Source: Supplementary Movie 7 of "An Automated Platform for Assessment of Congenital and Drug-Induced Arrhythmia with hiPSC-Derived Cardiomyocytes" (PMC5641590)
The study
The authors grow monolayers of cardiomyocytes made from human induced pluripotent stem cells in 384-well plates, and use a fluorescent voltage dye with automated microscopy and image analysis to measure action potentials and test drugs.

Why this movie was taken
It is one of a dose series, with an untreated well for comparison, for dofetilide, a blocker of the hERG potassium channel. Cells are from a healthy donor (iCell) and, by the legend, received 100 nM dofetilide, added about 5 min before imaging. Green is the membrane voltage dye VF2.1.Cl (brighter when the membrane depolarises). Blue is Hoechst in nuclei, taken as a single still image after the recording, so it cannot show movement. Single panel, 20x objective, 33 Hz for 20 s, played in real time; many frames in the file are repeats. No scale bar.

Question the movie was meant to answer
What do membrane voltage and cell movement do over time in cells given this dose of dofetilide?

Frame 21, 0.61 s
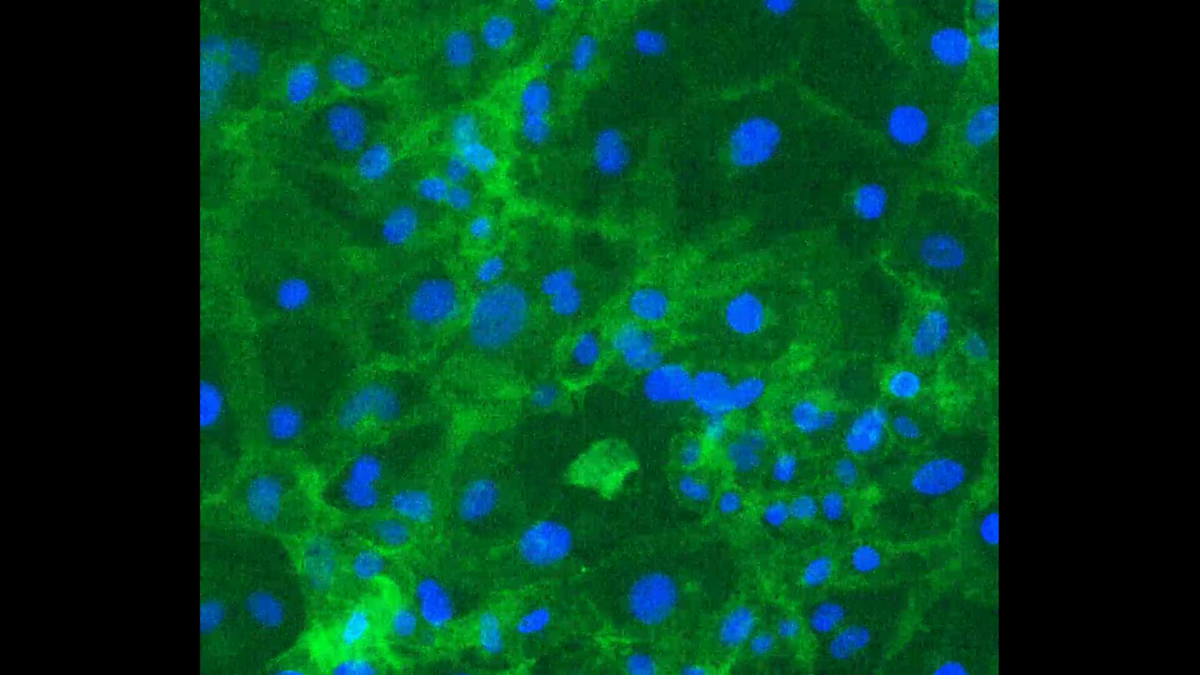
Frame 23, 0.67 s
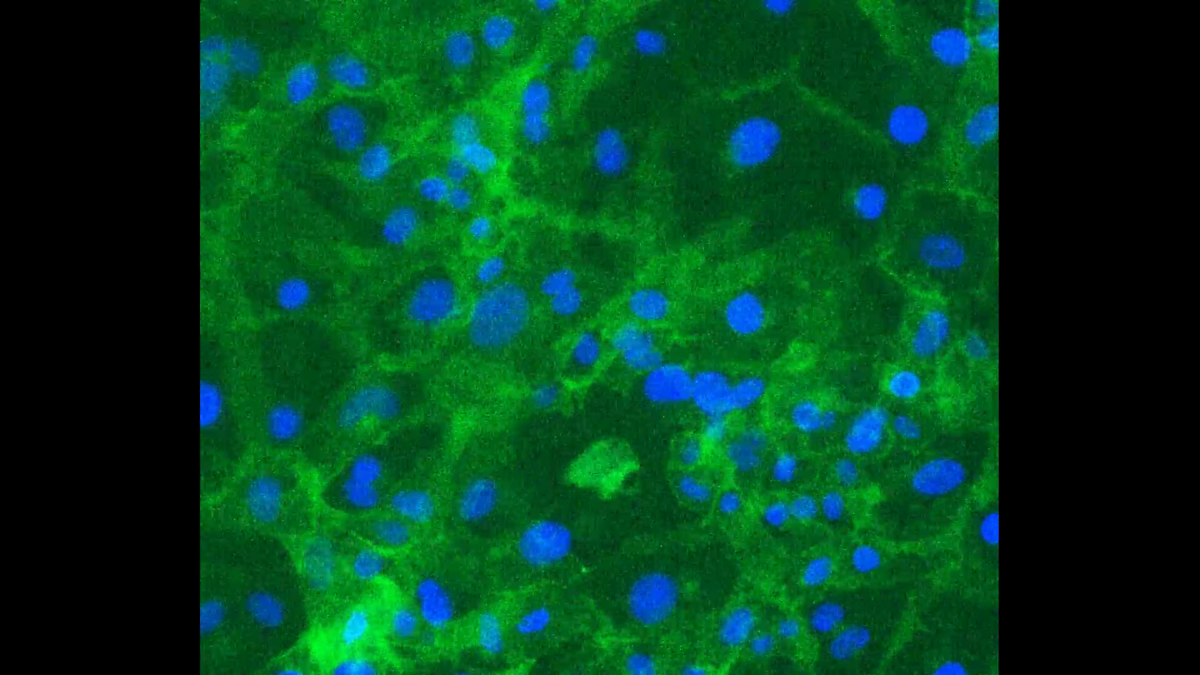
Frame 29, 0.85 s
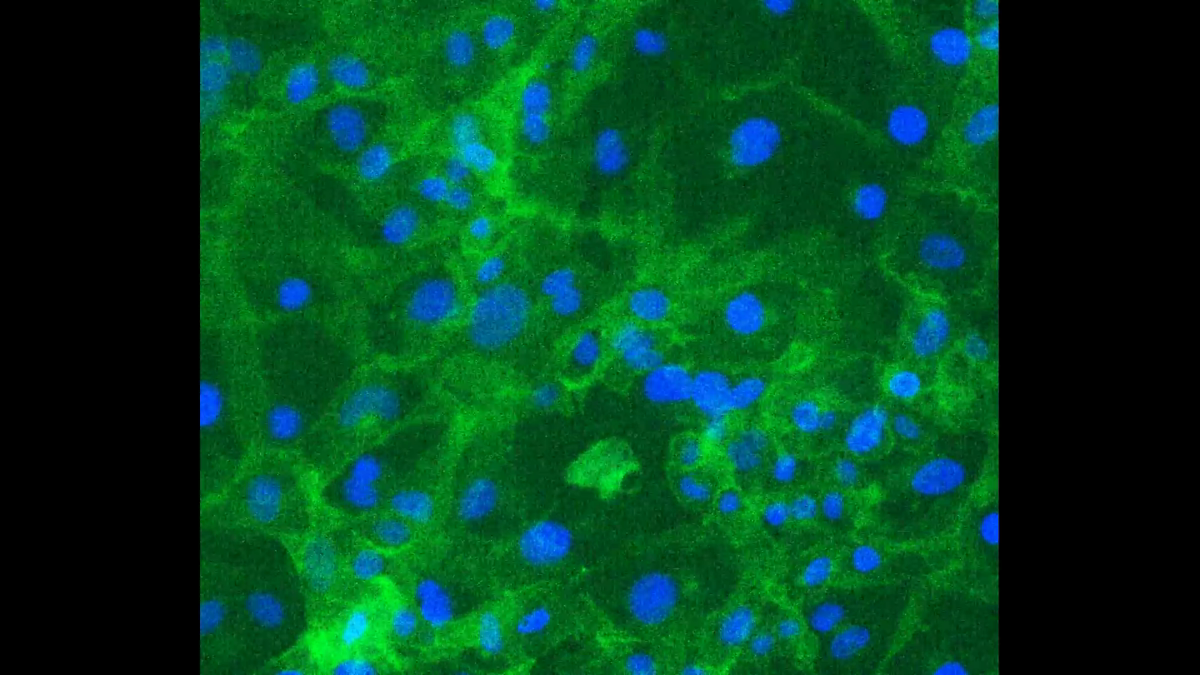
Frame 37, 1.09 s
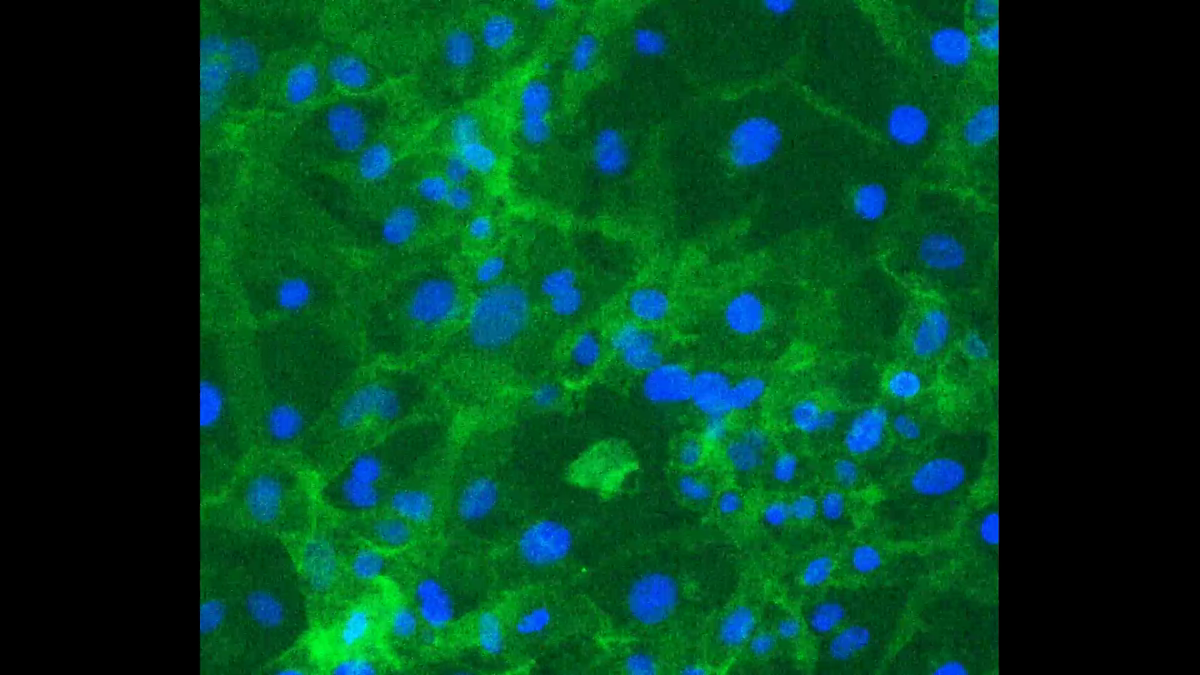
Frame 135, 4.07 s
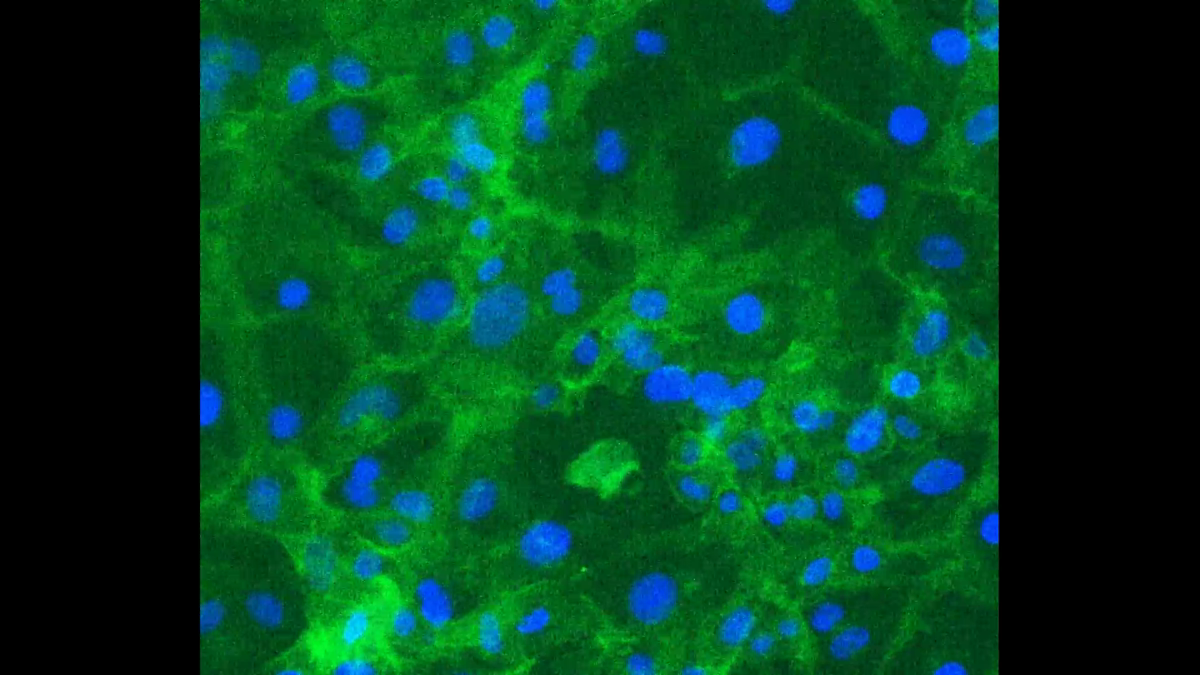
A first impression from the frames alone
A fast electrical rhythm runs for 20 s with no resolved contraction. The notes measure about 32 VF2.1.Cl oscillations of about 5% each, every 0.63 s. The kymograph bands stay straight, and the patch hook and cell borders keep their places throughout. The untreated well shows plain contraction in the same kind of recording. Published work cited in the notes (PMC5573420) found that 100 nM dofetilide greatly raised contraction rate, so a sheet cycling fast without visible beating is not the simple expectation. Two opposite causes are possible. Calcium transients may be too small because each depolarisation is small and stores refill little. Or a persistently depolarised membrane may hold cytosolic calcium high, so the sheet sits in tonic, incompletely relaxed tension with little left to modulate. The movie cannot separate these.

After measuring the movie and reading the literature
Fast weak heart-cell electrical rhythm without visible beating
In one recording at a high dose of a potassium-channel blocker, a sheet of human heart cells fires small, fast, synchronised electrical waves with no measurable beating, which the source paper itself already states for this movie.

Limits first: this is one field at 100 nM, with no calcium, force or pre-drug recording, so the cause is untested.

Seen: the sheet fires 32 small depolarisations in 20 s, 0.63 s apart, each about 4.7% in brightness and nearly in phase across the field. It does not visibly beat. Of 28 measurable events, none moved the sheet more than 0.2 display pixels, and the median was near the random-time value (0.070 v 0.051 px). In untreated cells 11 of 11 beats moved it about 1.6 px. 'No resolved contraction' is confirmed.

One measurement went against stillness: averaging on the electrical peaks leaves about 0.03 px, z 2.9. It does not repeat between odd and even beats (p 0.14), lacks the 0.12 s lag seen in contracting movies, and brightness change alone gives z 1.5. A movement under about 0.1 px remains possible.

Why no beating? The first reader left weak calcium triggering and held tension open. In Movie 5 (3.7 nM), 3 of 3 full beats from a repolarised membrane moved the sheet 1.1-1.7 px, while 6 of 6 small upstrokes moved it at most 0.18 px. The sheet also largely relaxed during its long depolarised plateau. In Movie 6 (11 nM), motion followed upstroke size (rho 0.92, n=24). These favour weak triggering, at those doses.

Two results limit this. Movie 6 events of about 5% moved the sheet about 0.5 px, but equal-sized events in Movie 7 did not. And recovery time, which I first proposed to explain that, failed: in Movie 6 interval adds nothing beyond amplitude (partial rho 0.03), and Movie 5 shows no interval effect. So the equal-size difference is unexplained; a poorly contractile field is a live rival, and I lower weak triggering to about 60%.

The source paper already says these doses caused 'rapidly firing subthreshold APs that did not induce contraction', citing Movies 6 and 7, and plots the rhythm in Figure 3A. Supplementary Figure 3 shows a similar fast rhythm under E-4031. Movie 6 does contract weakly in 10 of 24 events, and text and legend disagree on its dose (33 v 11 nM).

The conflict with PMC5573420 is weak: that study used a voltage dye chosen to ignore movement. The nearest outside paper, PMC6078349, describes a similar depolarised oscillation under E-4031. Verdict: real, already in the source paper, of low interest; what is left is the per-event voltage-motion comparison.

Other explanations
1) Tonic, incompletely relaxed tension (about 15%). Seen: in Movie 5 the sheet relaxes while still depolarised; after a 1.6 px twitch, position is 0.14 px at 6-7 s, 0.06 at 7-8 s, 0.01 at 8-9 s, against -0.12 when repolarised. So about a tenth of a twitch is held. Against this rival, but two plateaus in one well at 3.7 nM; rest length at 100 nM is untested.
2) Poorly contractile field or well, or one that did not beat before drug (about 20%). Cannot be tested: each movie is another field with no pre-drug recording. The unexplained difference between equal-sized events in Movies 6 and 7 keeps it open.
3) Imaging or codec hides movement (about 5%). Movement like Movie 6's larger events is excluded; movement under about 0.1 px is not.
4) Motion producing the electrical signal: against, it is sheet-wide, in phase and almost without displacement.

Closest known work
PMC5641590 (opened, source): same movie, same statement. New here: displacement numbers and the per-event comparison only.
PMC6078349 (opened in part), nearest outside paper: 650 nM E-4031 gave, in 3 of 10 hiPSC-CMs, a depolarised oscillation with beating frequency up 111%; in EADs, calcium followed small voltage oscillations. Same kind of electrical state; other blocker, patched cells, no contraction result seen in the passages read.
PMC5573420 (opened in part): 100 nM dofetilide 'dramatically increased the spontaneous rate of myocyte contraction', in a study using a ratiometric voltage dye chosen to be independent of movement, so probably an electrical rate (inference); no clear conflict.
PMC7582727 (opened in part): hERG toxin BeKm-1 at 100 nM raised field-potential frequency 0.2 to 0.7 Hz; contraction reported at 2 nM, amplitude unchanged.
PMC6754438 opened in part, PMC4160570 seen as abstract only: no matching result seen.

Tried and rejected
Short recovery interval as a second cause: failed the partial correlation in Movie 6 and the Movie 5 intervals; my earlier wording that longer intervals always moved the sheet was also wrong, as 2 Movie 6 events after 0.73 s did not. Raw block displacement: dominated by noisy low-texture blocks. The 1.59 Hz residual as contraction: not repeatable between beats and without the lag seen in contracting movies. Comparing absolute brightness between wells: not calibrated. Movie 7 event-by-event correlations: none significant. Literature searches: no closer case found.

